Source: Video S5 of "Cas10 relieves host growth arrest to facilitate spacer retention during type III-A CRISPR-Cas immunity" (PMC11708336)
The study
The authors infect Staphylococcus aureus RN4220 carrying a plasmid-borne S. epidermidis type III-A CRISPR-Cas system with phage, and test how the target's position in the phage genome and the nucleases Csm6 and Cas10 affect the outcome for the host.

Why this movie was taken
It tests a strain with catalytically dead Csm6 (dCsm6, a non-specific RNase when active) and a spacer against the phage gp36 transcript (per caption). The phage, ΦNM4γ4gfp, carries gfp. Single panel: phase contrast (grey) with GFP (green, reporting phage-encoded GFP expression). Cells sit in a microfluidic chamber under flowing medium at 37°C; phage was supplied for 20 min. Phase images were taken every 2 min, GFP every 10 min. Printed labels run from "0 min pre-infection" to "600 min post-infection"; the pre-infection duration is not certain. Scale bar 10 µm.

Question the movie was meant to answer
Without Csm6 activity, what happens to individual cells and their GFP signal after phage is added?

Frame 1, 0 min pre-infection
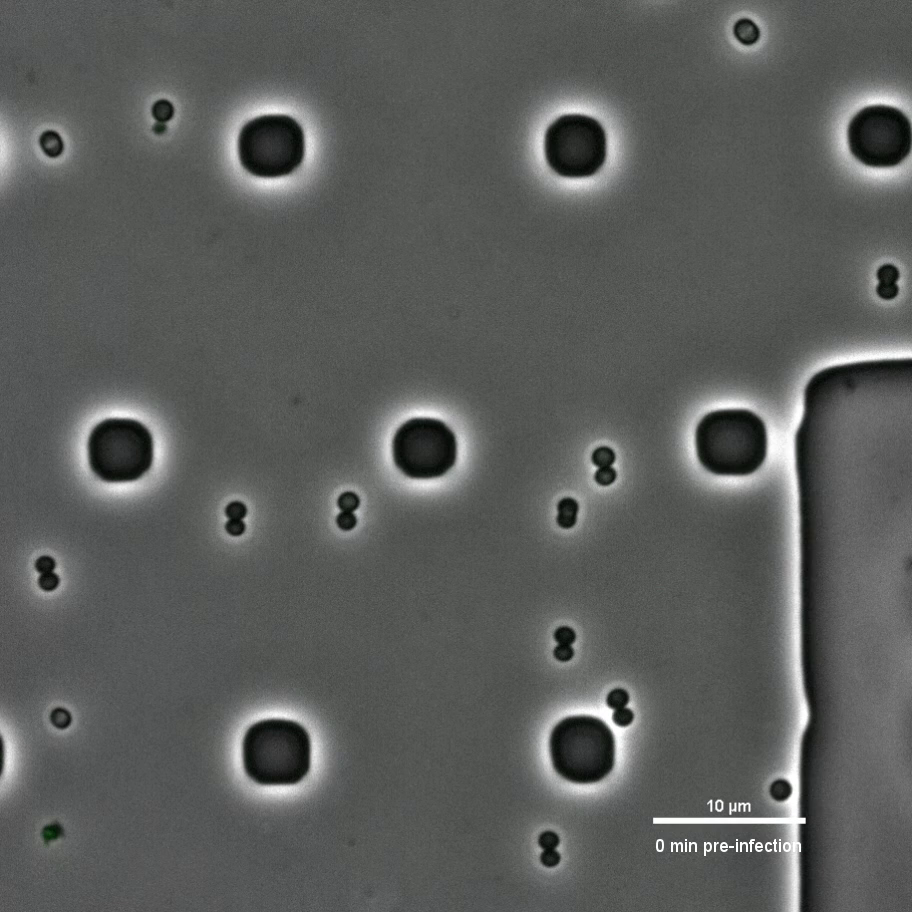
These *Staphylococcus aureus* cocci carry a type III-A CRISPR system whose Cas10-Csm complex uses a guide RNA to find phage transcripts. In such systems, target binding switches on Cas10 in two ways: it cuts DNA, and it makes cyclic oligoadenylates that activate Csm6, which degrades host and phage RNA alike and can halt growth. Here Csm6 is catalytically dead, so defence probably rests on the complex cutting the target transcript and on Cas10's DNase. Because recognition needs transcription, immunity cannot begin until the target region is expressed, by which time the phage may have replicated or made lytic proteins. GFP will report phage gene expression, and loss of phase-dark cell bodies will suggest lysis.

The population is still uninfected and sparse. Nine pairs of phase-dark, smooth-edged cocci look intact; most are probably sister cells still attached after division, and one tighter pair near the centre seems less separated. Growth itself cannot be judged from one frame. A few single cocci have pale centres and may already be damaged or dead. The intact cells show no evident GFP. Weak signal in an irregular clump and a speck beside one coccus precedes phage, so it is probably autofluorescent debris. The large dark squares are chamber pillars.

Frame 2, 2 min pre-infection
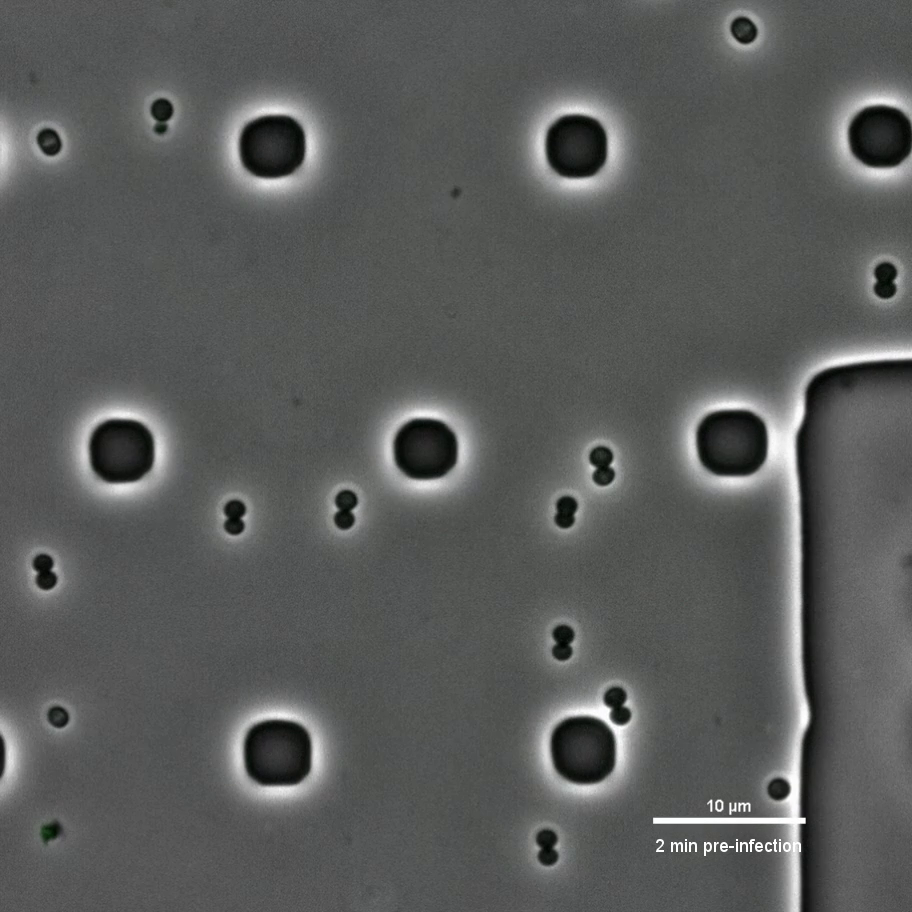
The cocci are still in their uninfected state, and two minutes is too short to show much growth in a cell that typically takes 20 to 30 minutes to double. All nine pairs persist, with no new cells and no lysis. The tighter pair near the centre now has a more distinct waist, which may mean the sister cells are splitting their shared septal wall. In *S. aureus* that final separation can be abrupt, but a slight focus change could give the same look, so I would not yet call it a division.

The single cocci I described as pale now look darker inside, so their pallor was partly focus and is weaker evidence of damage than I suggested. GFP is imaged only every 10 minutes, so the unchanged signal in the debris probably adds no new information. The pre-infection label counts upward, so phage arrival is not imminent by that clock.

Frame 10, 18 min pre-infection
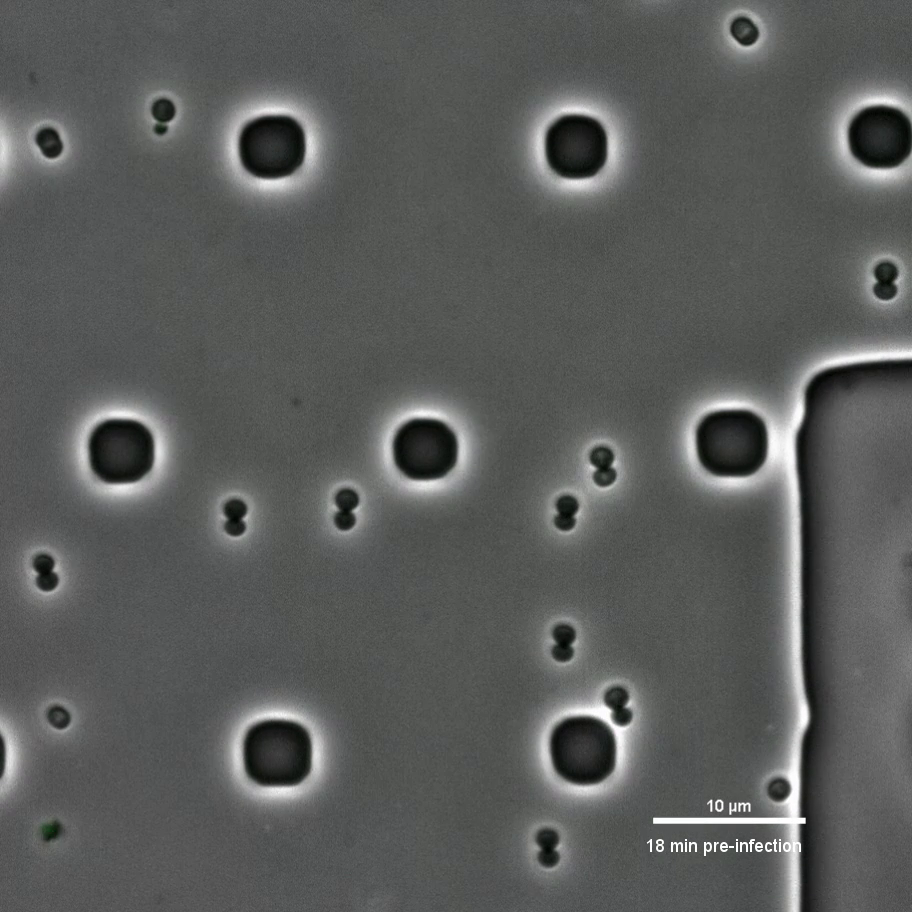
The uninfected cocci are probably still in lag, rebuilding ribosomes and adding wall after being loaded into fresh medium, because 16 minutes has produced no new cells. That is most of a typical doubling time for fast-growing *S. aureus*, yet all nine pairs remain pairs. Several cells look marginally larger, and the oval coccus at the far left is now longer and more lobed, which may mean it is growing toward division. The tighter central pair shows no abrupt separation, so its earlier waist is better read as focus than as septal splitting.

Cells in the pair nearest the right-hand pillar have gradually become paler inside. Slight swelling or dilution of the cytoplasm could do this, but so could focus drift, and their intact outlines show no lysis. At least one new GFP image should fall in this interval. Intact cells still lack evident signal while the clump keeps its own, supporting autofluorescent debris and giving a dark baseline before phage.

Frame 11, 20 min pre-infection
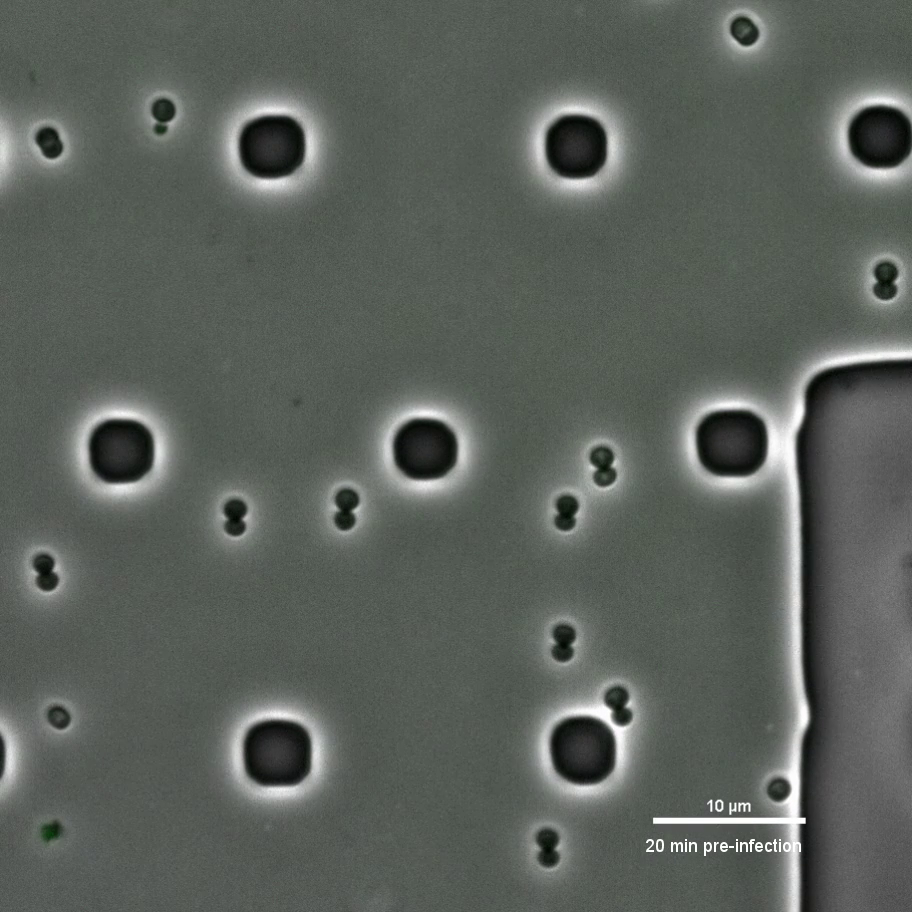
The cocci are still in lag and still making no detectable GFP. A faint, even GFP-channel signal in the open chamber steps up to about twice its earlier level by 20 min. Such a weak signal was already there from the start, over the cells as much as between them, and the solid side wall shows none. Slightly fluorescent medium shown under a changed lamp output or display scale fits best, because the debris clump brightens at the same time. The printed label still reads pre-infection, so there is no reason to read it as phage arriving, and the signal over the cells is no stronger than their surroundings.

All nine pairs remain intact, with no division or lysis, as expected over two minutes in cells that have not yet resumed growth.

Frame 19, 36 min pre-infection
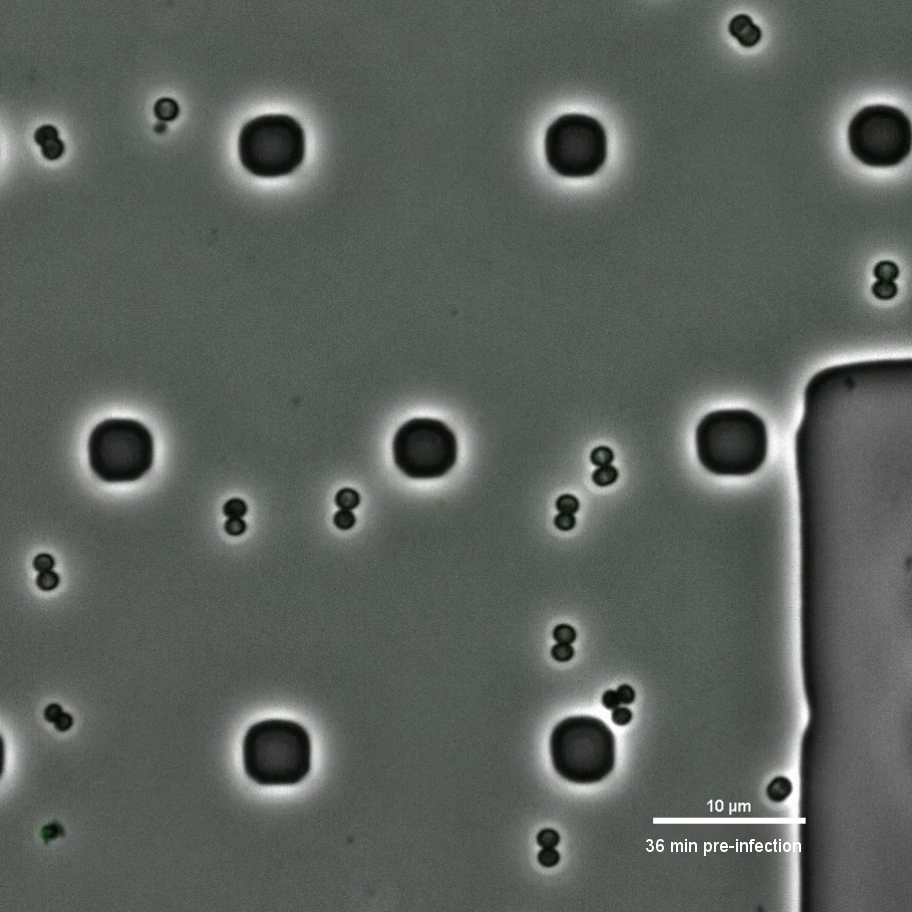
The cocci are coming out of lag and have begun to divide. In the pair beside the lower central pillar, the upper cell looks two-lobed at 34 minutes and is two distinct cells by 36, while its sister is still single. That speed fits the abrupt, mechanically driven splitting known for the *S. aureus* septal wall, which takes milliseconds (PMC4999543). The new daughters lie roughly crosswise to the old pair, as expected when successive division planes alternate. The pale single coccus at lower left has also become a pair, between 30 and 34 minutes, so it was viable, not damaged as I first suggested. The oval cells at top right and upper left are now more clearly bilobed, probably nearing separation, though sharper focus after 30 minutes exaggerates this.

No intact cell shows GFP above its surroundings and none has lysed. The faint signal in the medium persists at a constant level and does not distinguish cells from fluid, so it reports nothing about infection.

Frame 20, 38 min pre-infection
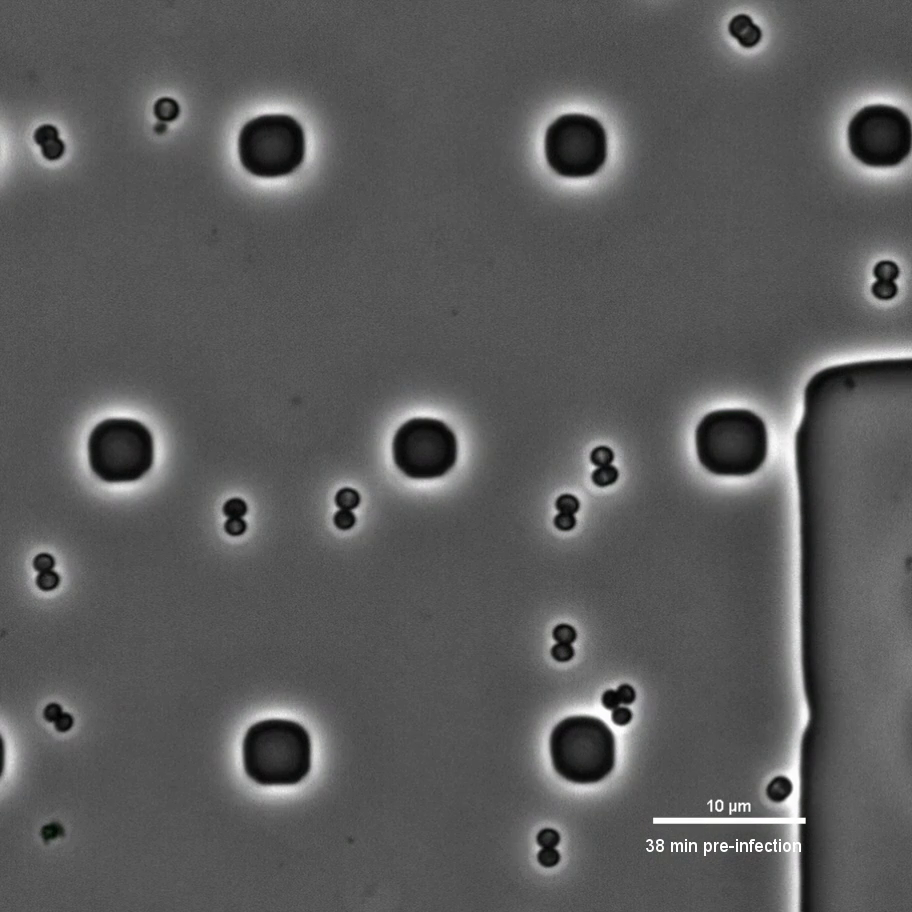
The cocci are unchanged over these two minutes: the group of three beside the lower pillar stays at three, no further division is complete, and none has lysed. Resumed growth is still patchy, with only a couple of cells past their first division.

The even GFP-channel signal in the open chamber drops out at 38 minutes, and the autofluorescent debris clump dims in the same frame. A change that affects medium and debris together is better explained by illumination or display scaling than by a change of medium, and the label still says pre-infection. No intact cell shows GFP, so this remains an uninfected baseline.

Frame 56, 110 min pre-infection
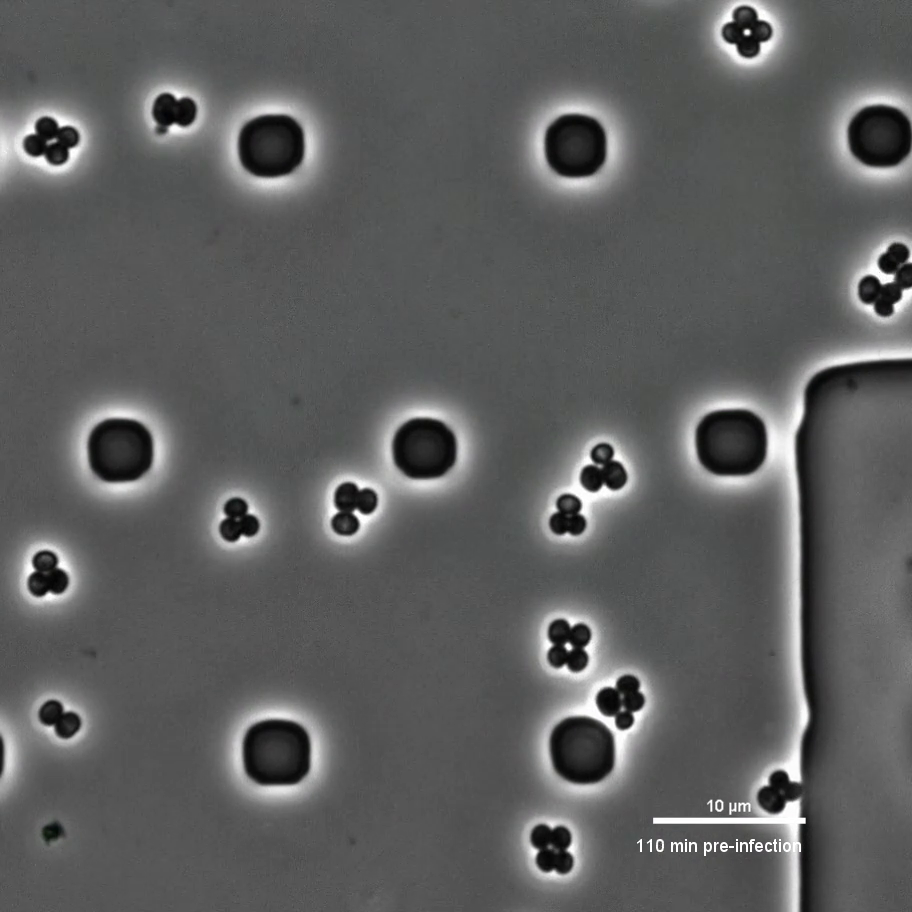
The cocci have left lag and are all growing or dividing, but slowly and out of step: about 27 visible cells have become about 48, less than one doubling in 72 minutes. Rather than uniformly fast growth, this probably reflects cells still recovering from loading. In the group above the side wall, a pair became four by 62 minutes and is now about six, while the lower-left pair has only enlarged. In five other pairs just one sister has divided, leaving groups of three; several of the undivided sisters are paler and oval. Those may be growing later, though lying at a different focal height would also make them pale. Daughters tend to form squares, fitting alternating division planes.

The faint chamber signal switched on and off several times in this interval, for a few minutes each time, at one of a few fixed levels. That is how illumination or display scaling behaves, not medium exchange. No intact cell shows GFP and none has lysed, giving a healthy baseline before infection.

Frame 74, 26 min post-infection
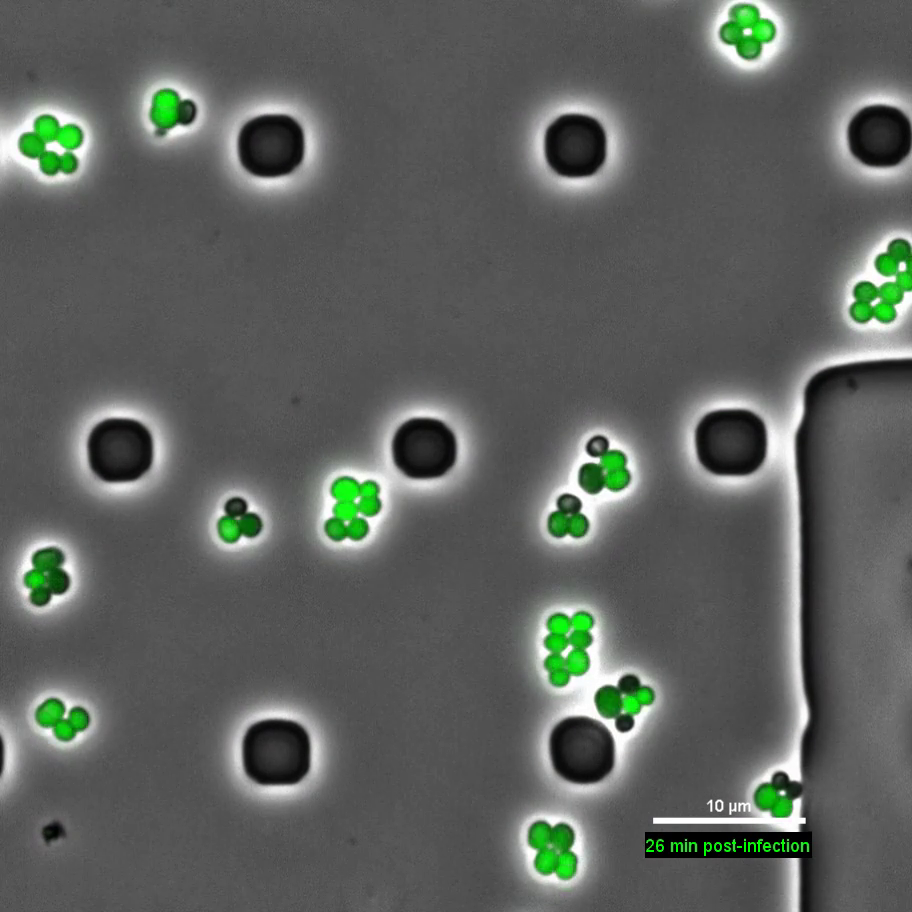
The phage has entered most cocci and its genes are being expressed, while CRISPR has yet to produce a visible outcome. GFP is absent through 16 min post-infection, faint in many cells of most groups by 18, and clear in roughly 55 of about 63 cells by 26. Because GFP must be translated and mature before it shines, phage transcription probably began minutes earlier. Attached sisters differ sharply, which may reflect when each was infected, how many phage entered, or its physiological state. About eight cells remain dark or nearly so; they may be uninfected, lagging, or already clearing phage. Three were among the pale, undivided sisters, but another pale cell divided around 2 min and now glows, so pallor alone did not mark inactive cells.

Division continued after phage arrived: the foursome above the lower pillar became five by 8 min, six by 12 and seven by 22, and most other groups added at least one daughter. Early infection therefore did not block cells from finishing divisions already under way. No cell has lysed. GFP shows phage expression, not whether the gp36 transcript has yet been made or cut.

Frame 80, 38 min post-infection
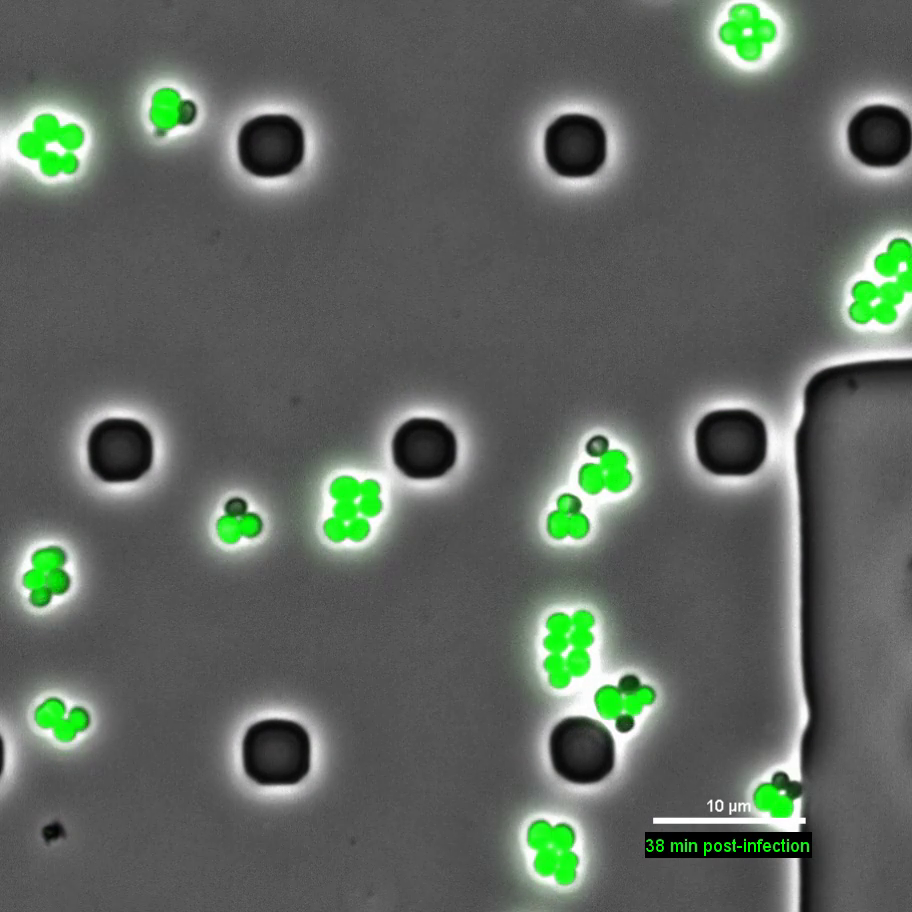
Infected cocci are still accumulating phage-encoded GFP, so any CRISPR attack has not yet visibly stopped phage expression. Cells that were dim at 26 min are bright by 38, evening out many of the differences between sisters; they probably differed partly in infection timing. Display saturation hides further differences, and maturation of GFP already made could add signal after transcription slows. Dead Csm6 would leave phage and host mRNAs without its non-specific degradation, but this movie alone cannot show that this causes the rise.

One dark cell in the trio below the central-right group gains a patchy signal by 34 min. With no lysis to release new phage, this is probably a late start from the first exposure. About seven cells stay dark. Division has nearly ceased: only the bottom group shows a probable new daughter, around 28 min. Partial losses at 32 and 36 min are channel misalignment. GFP changes within minutes here, so my earlier reliance on strict 10-minute sampling was unsafe.

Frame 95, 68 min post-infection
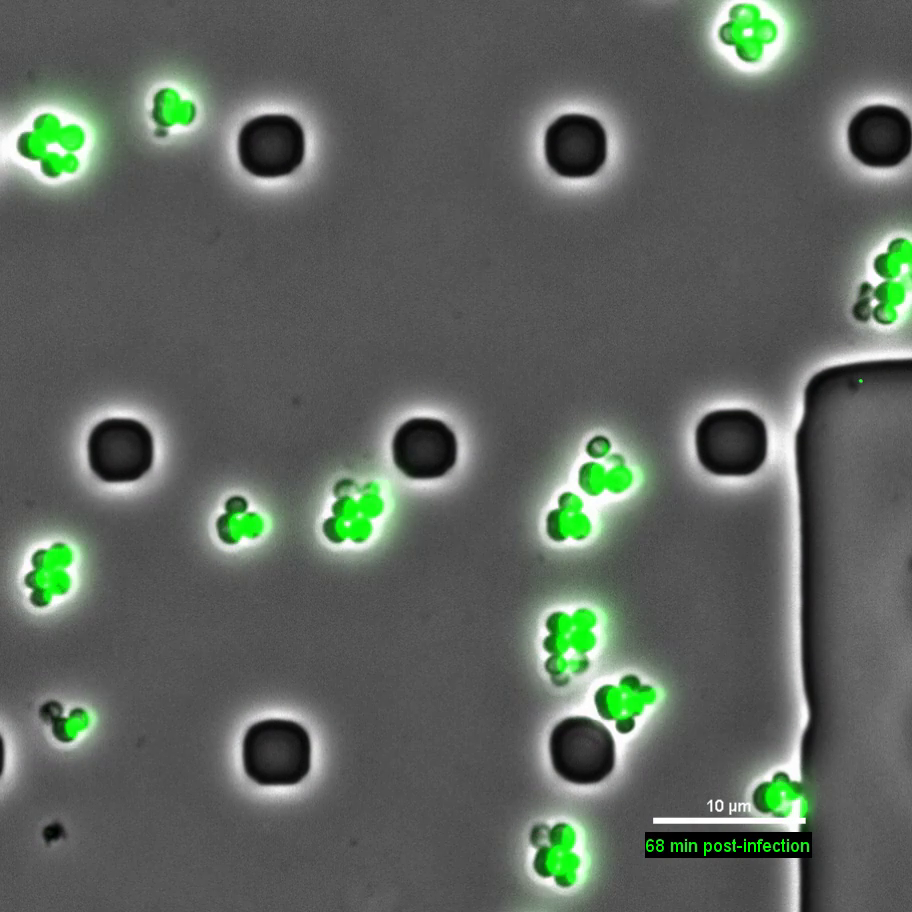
Infected cocci are now bursting, so in these cells CRISPR defence without Csm6 activity has not stopped the phage from finishing its lytic cycle. By 58 min, cells in the lower-left group and single cells in the right-hand and central groups lose GFP. More follow at 64 and 68 min, including the upper cells of the group beside the central pillar, making roughly ten in all. Their phase-dark bodies become pale or shrunken remnants, which points to lysis. CRISPR clearance would leave intact bodies, and stable GFP would not vanish from them within minutes. Phage holin and endolysin probably opened the membrane and wall, letting cytoplasm escape.

Losses often involve touching sisters but are staggered, probably reflecting different infection times or phage loads. Most infected cells remain intact without clear division; some could still be restraining phage. Released phage could reach the dark cells, but their apparent brightening at 68 min is mostly channel misalignment, as they were still dark at 64.

